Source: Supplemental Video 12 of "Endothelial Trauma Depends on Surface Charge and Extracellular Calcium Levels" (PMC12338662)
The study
The authors expose endothelial cells to histones, proteins released into the blood in trauma and sepsis, and test how calcium entry and extracellular calcium relate to membrane damage. Ionomycin, which raises intracellular calcium, is used for comparison.

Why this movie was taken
It is part of the live description of membrane behaviour under ionomycin. The cells are cultured human endothelial cells (EA.hy926 by the methods), treated with ionomycin (10 µM in the methods). The dye FM1-43 (2 µM) fluoresces when inserted in lipid bilayers; it labels the plasma membrane, does not normally cross it, and stains internal membranes if a cell is damaged or permeabilised. There is one panel, shown as a tilted plane; black above and at right is outside the image. Colour appears to code intensity (dark blue low, green to pale cyan high), but no key is given. The recording lasts 30 min, played at 96x; acquisition was 1 frame per second by the methods. No clock or scale bar is visible in the two frames seen. When ionomycin was added relative to the first frame is not stated.

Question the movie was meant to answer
How do labelled membranes, within, at the edges of and between cells, change over time during ionomycin exposure?

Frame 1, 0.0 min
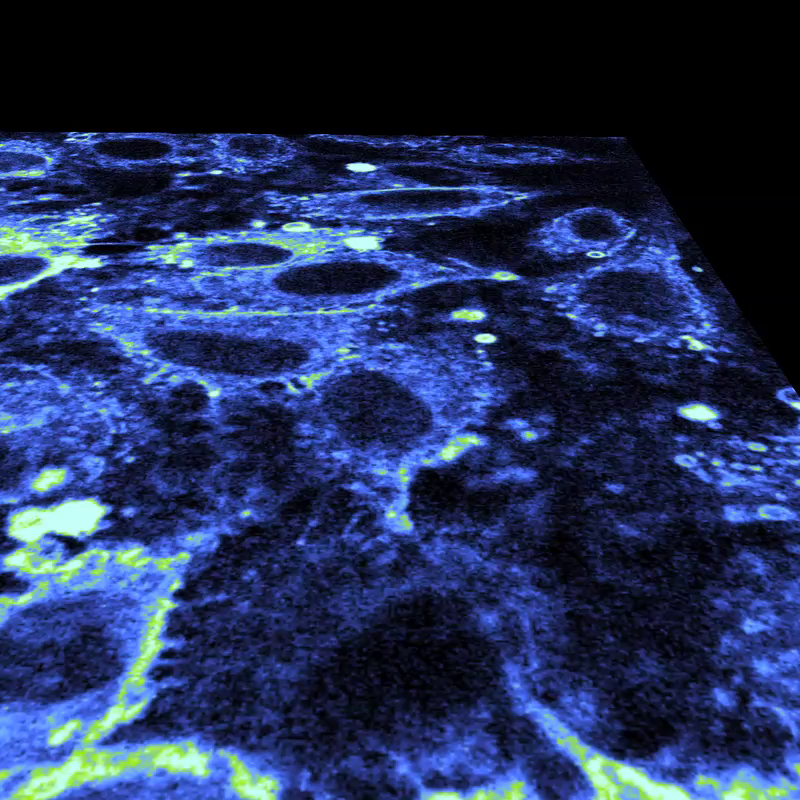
These endothelial cells form a thin, flat sheet like the one lining a vessel, joined at overlapping edges. Each normally holds cytosolic calcium around 100 nM, some ten-thousand-fold below the level outside, using pumps and an intact plasma membrane. Ionomycin bypasses that control by carrying calcium across membranes, from outside and from internal stores. In other cells, a sustained rise drives actomyosin contraction, vesicle fusion, lipid scrambling and blebbing, and also recruits membrane repair proteins. The experiment asks which of these responses reshape the membranes here, and whether the barrier to FM1-43 fails.

The cells are still spread and mostly in contact, with FM1-43 strongest along some borders, where membranes of neighbours probably overlap or fold. Short projections bridge some edges, perhaps filopodia or retraction fibres. The dye is not confined to the surface: several cells show granular staining around dark, well-outlined nuclei, while broad, thin regions stay dim. Endocytosed dye could explain this, but so could membranes already made leaky, since ionomycin may have been added before this frame. Bright clumps and small rings lie on or between cells, probably vesicles, blebs or debris. The sheet is therefore largely intact but uneven, and not a certain untreated baseline.

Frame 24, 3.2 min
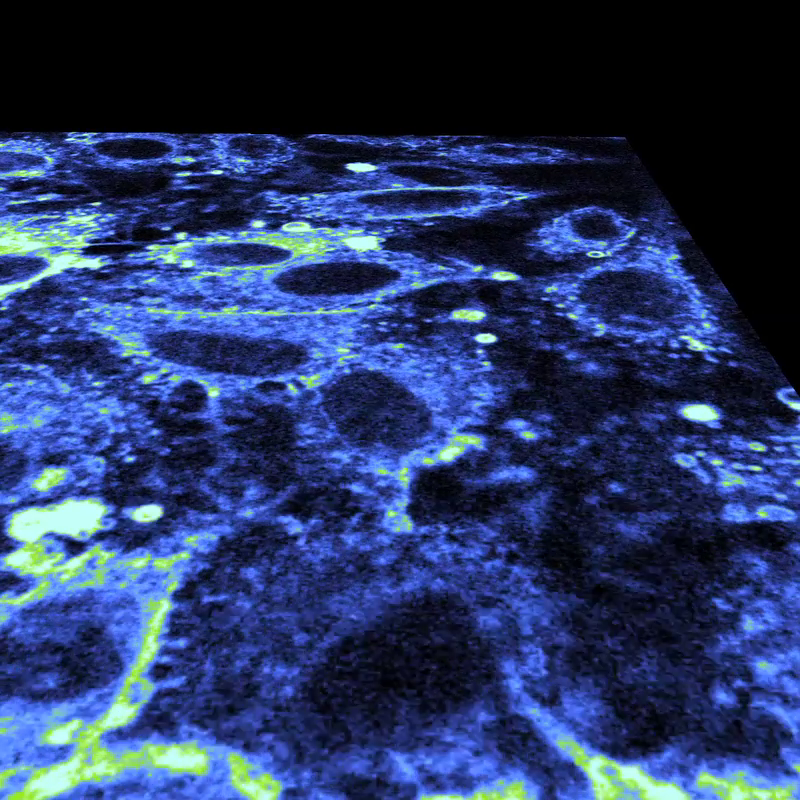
The endothelial cells are gaining a little FM1-43 inside but still keep their shape and contacts. Granular staining rises modestly in the thin, formerly dim cytoplasm, most clearly around the large dark nucleus of the broad foreground cell. The dye may be arriving by endocytosis or through a slow leak into internal membranes; a small focus shift could also bring more of the surface membrane of such flat cells into view. A wide breach would probably stain the interior quickly, and no cell shows that.

Cell borders neither retract nor open into gaps, and the short projections along the foreground border persist, so actomyosin contraction is not yet visible. In other cells ionomycin raises calcium within seconds to minutes, so either exposure is very recent or not yet begun, or the calcium rise has not yet remodelled these membranes. One bright body beside the large clump shifts in and out of view, then lies apart from it, suggesting a loosely held vesicle or debris rather than a newly formed bleb.

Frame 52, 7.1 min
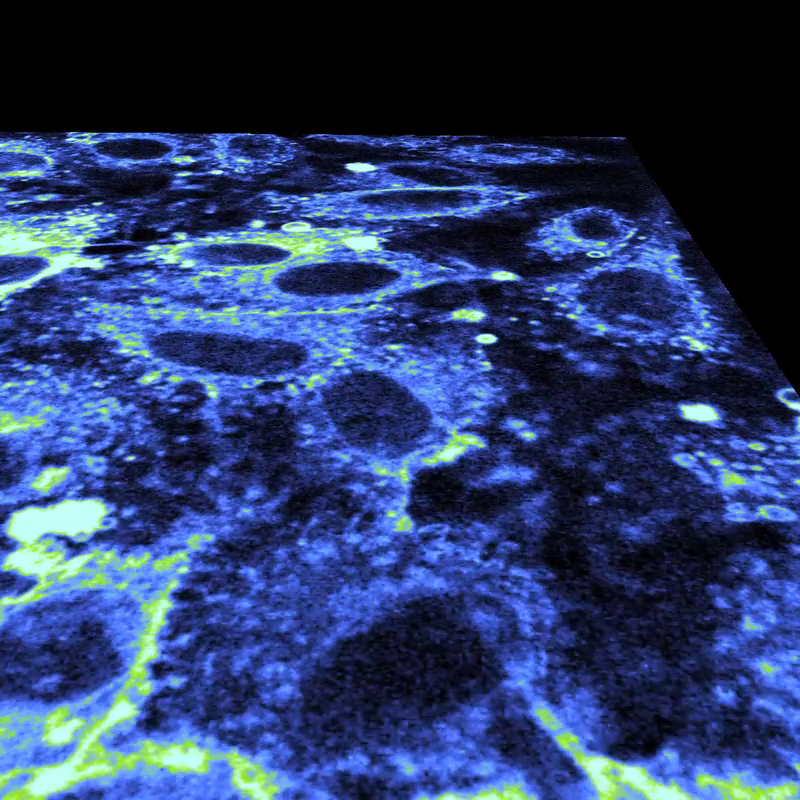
The endothelial cells keep accumulating FM1-43 on internal membranes, steadily and without collapse of the sheet. Around the nucleus of the broad foreground cell, staining climbs by about a third, as fast as in the first three minutes, and diffuse grain gives way to distinct patches and faint rings. Dye on endosomes, or reaching the ER and nuclear envelope through a small leak, could explain this. FM1-43 can also pass through some open cation channels in other cells (PMC1779769). The gradual rise again argues against a wide tear. Dark nuclei do not prove the barrier intact, since their interior offers little membrane to stain.

The foreground border that carries short spurs stays in place, and small dark pockets persist between the spurs, as they have since the first minutes. One spur loses contrast while the next gains it, and a small dark-centred loop within the border shrinks, so folds and projections are probably being reworked one by one. The cell's opposite border takes up about a fifth more dye. Farther back, a continuous border keeps the same fine beading. No broad contraction or blebbing is visible. The bright body beside the clump has gone, which fits loose material.

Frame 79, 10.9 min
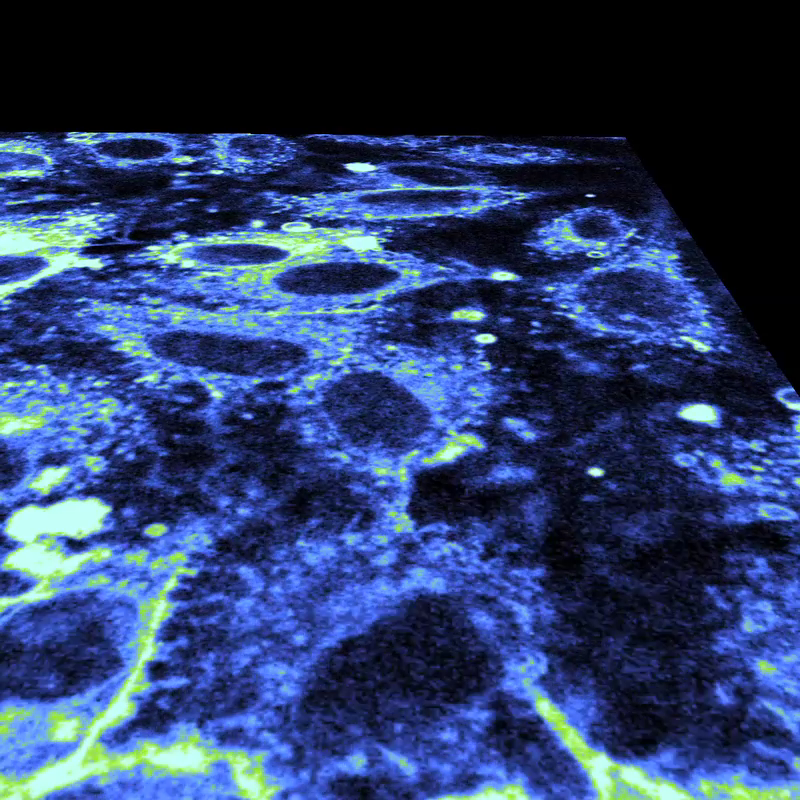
The endothelial sheet is still holding together, and the clearest remodelling is at the foreground junctions. The spur-bearing border becomes thinner and sharper along its two end thirds, by roughly a fifth, while its middle third keeps its width and the two cells do not draw apart. Overlapping membranes may be flattening or folds smoothing out as local tension changes, although a small local change in height could also slim a sloping contact. The cell's opposite border does something different: it brightens by about a quarter and becomes more even along its length, as if more labelled membrane were lying in that contact or more dye were entering it.

Short spurs still reach from the first border into the broad cell, with dark pockets between them. Spaces between projections or folds explain these pockets better than vacuoles.

Inside the broad cell, staining stays granular and heaviest beside the nucleus, and it rises by about another fifth. Accessible membranes are therefore still filling, through slow uptake or a limited leak, and show no sign of saturation. A ring-like body appears near the large clump and shifts position within a minute, so it is probably a loose vesicle; no cell is seen shedding it.

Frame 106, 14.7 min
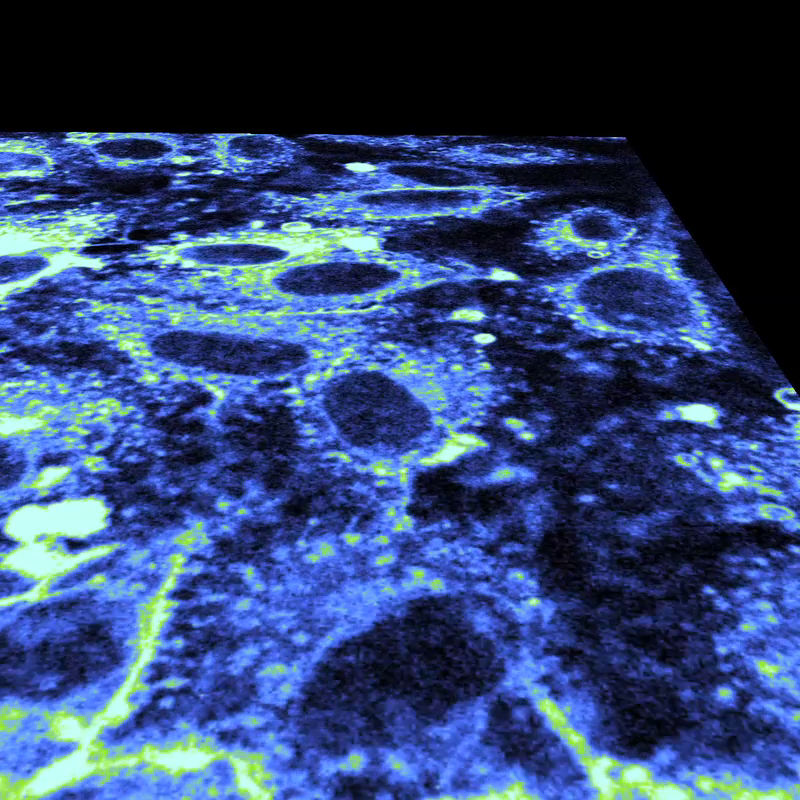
The endothelial cells' internal membranes keep filling with FM1-43, and discrete bodies now stand out. In the broad foreground cell, bright puncta become prominent around the nucleus from about 12.8 min, but many occupy places that were already faintly stained, and their pattern hardly shifts. They look like fixed structures filling in place more than vesicles gathering there. Moving endosomes should change places unless transport has stalled; ER or mitochondria reached by dye would fit a fixed pattern. Ionomycin fragments the ER in neurons, there through NMDA receptors (PMC2668765), but no breaking-up is seen here. Neighbouring cells also grow more granular, with better outlined nuclei.

A bright body crosses the neighbouring thin cytoplasm, accompanied by a second from about 12 min, and reaches the foreground cell's stained margin near 13.5 min. A bright body is still moving about at that margin at 14.7 min. This fits loose vesicles drifting over the surface and meeting the cell edge, though transport inside a cell is not excluded.

The spur-bearing border stays narrow at both ends and widens slightly in the middle, so most of its earlier thinning lasts. No cell retracts, blebs widely or floods with dye.

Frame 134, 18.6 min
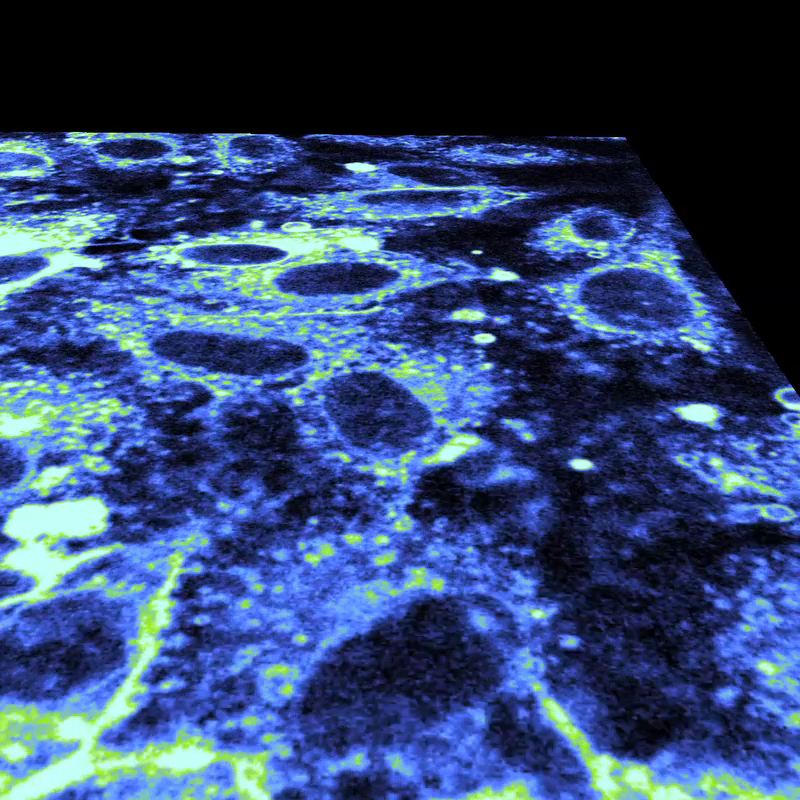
The endothelial cells continue to fill their internal membranes with FM1-43, while the sheet itself stays in place. In the broad foreground cell, perinuclear staining rises by roughly an eighth and the puncta sharpen without changing places. The cluster beside the nucleus keeps the ring-like outline it has had since early in the recording, so it brightens as a stable structure and gives no evidence of organelles newly swelling or fusing.

The new event is at this cell's margin, where one drifting body settles by about 15.5 min and then keeps its place. A second body appears just outside it at about 15.3 min, brightens within a minute, and afterwards varies in brightness while staying near. It is probably the trailing member of the pair that approached the cell. The margin therefore seems to have caught loose vesicles, which weakens the idea of blebs growing from this cell.

Another, brighter body leaves the side of a fixed bright body, crosses the thin cytoplasm, pauses, then partly doubles back. That wandering fits a loose surface vesicle better than directed transport.

Junctions hold and nuclear interiors remain dark, so I see neither sheet-wide contraction nor abrupt flooding with dye. Slow permeabilisation remains possible.

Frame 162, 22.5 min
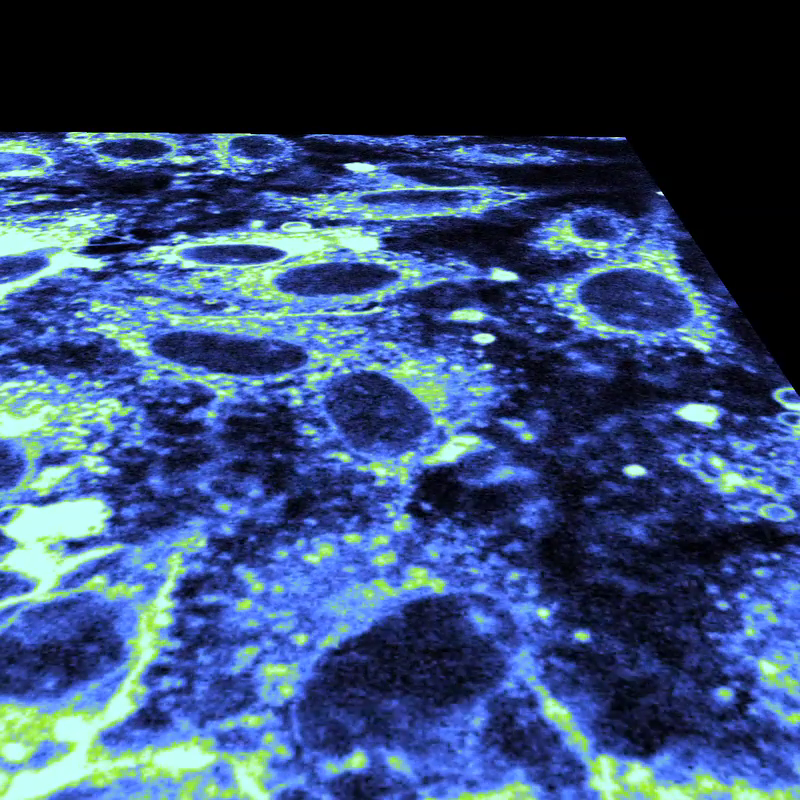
The endothelial cells are still taking up FM1-43, a little more slowly than at first but without reaching a plateau. Around the broad foreground cell's nucleus staining rises by about an eighth, the puncta keep their places, and the cluster beside the nucleus keeps its ring-like form. Slow endocytosis and a limited leak both still fit this, without retraction or flooding.

A change begins in one cell at the far edge of the sheet. From about 20.5 min the rim around its nucleus becomes steeper and brighter, by about 40 percent at the sharpest edge, as its cytoplasm also brightens. Dye may be reaching the nuclear envelope and surrounding ER, or vesicles may be crowding around the nucleus. Most other nuclei do not sharpen in step, so a shift in the whole focal plane is unlikely.

At the foreground cell's margin, the inner body stays fixed while the outer one swings outward by one to two of its own widths near 21 min and remains nearby, as a tethered vesicle would. The bright body over the thin cytoplasm reverses course and changes brightness, which supports a loose surface vesicle. The foreground border beside these bodies becomes more beaded but stays closed.

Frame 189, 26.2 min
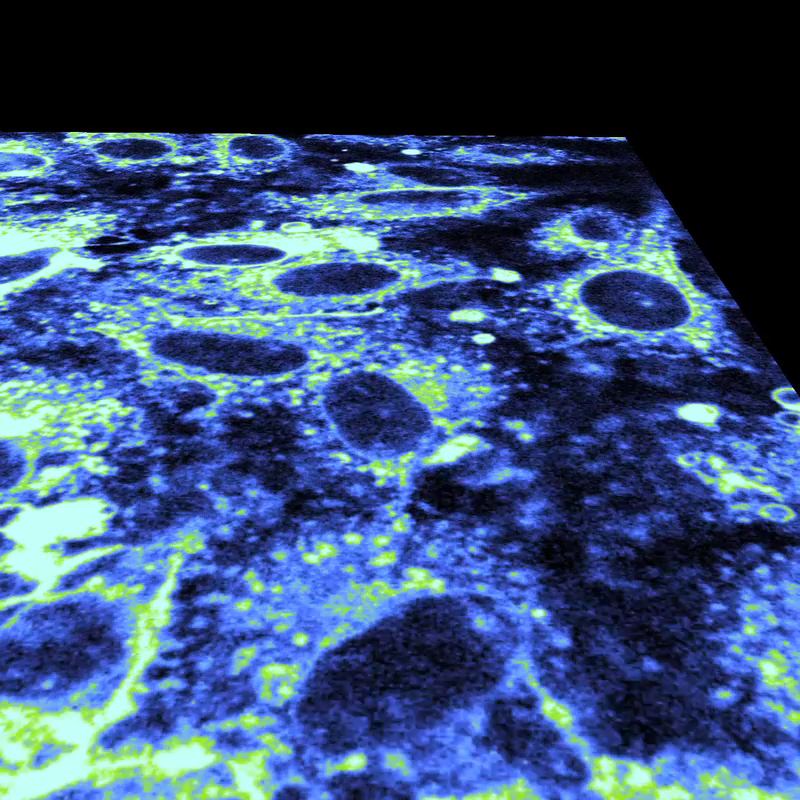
The endothelial cells keep taking up FM1-43, and the most striking change is in the cell at the far edge of the sheet. Its nuclear rim becomes about half as steep again, the haze over its nucleus falls by about a fifth, its outline becomes a smooth oval, and its cytoplasm brightens faster than its neighbours'. Dye filling the nuclear envelope and perinuclear ER, or vesicles crowding there, would brighten the rim. The clearing haze suggests this cell is also changing height, perhaps rounding slightly, so that the optical section now cuts the nucleus cleanly. Most other nuclei do not sharpen in step, so this is probably local.

In the broad foreground cell, staining rises by several percent and its puncta brighten without much change in number or place. This still fits slow endocytosis or a limited leak rather than a new breach.

At that cell's margin, the inner body stays put, while the outer drifts toward the border from about 23.5 min and fades to a faint patch by 26.2 min. It may be swinging on a tether or leaving the focal plane; no fusion or release is visible. The wandering bright body is lost after about 24.3 min.

The nearby border dims patchily around one lasting bright bead, yet no gap opens.

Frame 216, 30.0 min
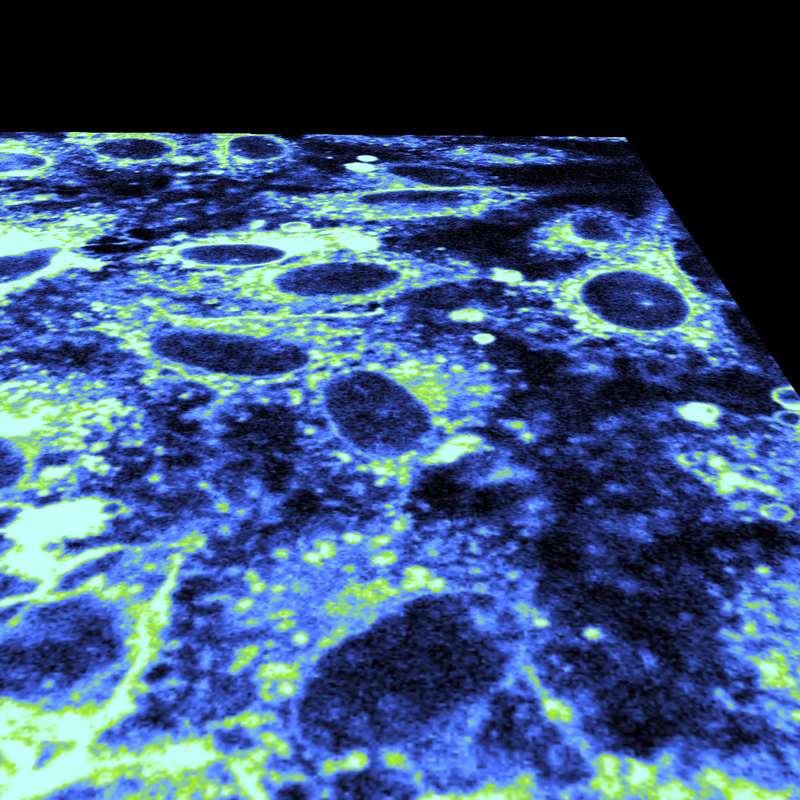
The endothelial sheet ends the recording intact and still gaining FM1-43, so 30 minutes have brought steady internal staining and local membrane rearrangement but no visible collapse, flooding or plateau. Perinuclear staining in the broad foreground cell rises by another eight percent or so; its puncta keep their pattern and its nuclear interior stays dark. The brightest cells are partly at the top of the display scale, so any further gain there is hidden. The cell at the far edge keeps its sharp nuclear rim and still brightens. Slow endocytosis and a limited leak both remain possible, and this dye alone cannot separate them.

At the foreground cell's margin, the inner body stays nearly fixed. The outer one flickers, brightening near 27.5 and 29 min, dropping from view until almost 30 min, then showing brightly a little farther out. A loosely attached vesicle moving up and down would do this, although the last body could be a new arrival; no release is seen. Farther back, another bright body drifts up to a fixed neighbour, as loose material might.

The adjacent border keeps its single bead while the stretch beside it dims further, and no gap opens. Without a known addition time or untreated control, these changes cannot be assigned firmly to ionomycin.

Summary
The plasma membrane normally keeps FM1-43 outside, so dye inside reports endocytosis or passage through the membrane, whether by a leak or through cation channels that admit the dye in other cells (PMC1779769). At 0 min these endothelial cells are spread, mostly in contact, and already faintly granular inside. Dye then accumulates steadily for 30 min with no plateau: perinuclear staining in the broad foreground cell rises about 3.6-fold on the display scale, fastest early but still rising at the end. Puncta become prominent there from about 12.8 min, yet their pattern hardly moves, so they are mostly fixed structures filling in place. After about 20 min one cell at the far edge develops a sharp, bright nuclear rim.

Borders narrow, widen or become beaded locally. Loose vesicle-like bodies drift over the sheet, and two appear to be caught at the foreground cell's margin. Nuclear interiors stay mostly dark, and no cell detaches, blebs widely or suddenly floods. Ionomycin should raise calcium, which in other cells drives fusion, endocytosis, scrambling and organelle fragmentation, but calcium was not measured here.

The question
The movie answers this partly. Within cells, stained internal membranes increase continuously and resolve into stationary puncta and, in some cells, clearer nuclear rims. At edges, the foreground cell's spur-bearing border narrows lastingly along its far third, narrows and partly recovers along its near third, and widens in the middle; its spurs persist but stand out less late on. The opposite border first brightens and evens out, until about 11 min, then dims around one lasting bead after about 20 min. Between cells, contacts mostly persist, with small dark pockets from the start but no large gaps.

The course is clear; the cause is not. Addition time is unknown and no untreated control is shown. The paper's histone recordings start with clean borders and dim interiors, and there single cells become bright against dim neighbours; its other ionomycin recordings start granular like this one, and one shows large blebs that this field lacks. These cells were therefore probably not at baseline in the first frame. Ionomycin effects still cannot be separated from ordinary dye uptake, nor leak from endocytosis.

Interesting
1. The far-edge cell's nuclear rim steepens about twofold between 20.5 and 30 min, while the haze over its nucleus falls and most other nuclei do not sharpen in step. Dye may be reaching the ER and nuclear envelope while the cell changes height. A rim does not prove a leak, because endocytosed FM dye reached the ER in outer hair cells (PMC6538584). Confidence is high for the change, low for the route. Test with z-stacks, ER, envelope and endosome markers, an impermeant DNA dye, and endocytosis blockers.

2. A small bright mark inside that nucleus stays in one place from the first frame and gains contrast slowly; a second, in a central nucleus, emerges gradually from about 11 min. They could be nuclear envelope infoldings becoming stained, or membrane above or below the nucleus. Confidence is low for identity. Test with z-stacks and a lamin or inner-envelope marker.

3. The foreground cell's border opposite the spurs loses about a third of its label beside a stable bead after about 18 min, while contact appears to hold. Membrane may be internalised or folds redistributed, perhaps through calcium-driven changes in actin or lipid asymmetry. Confidence is moderate for the change, low for the mechanism. Test with VE-cadherin, actin and annexin V imaging, with and without extracellular calcium, alongside vehicle controls.

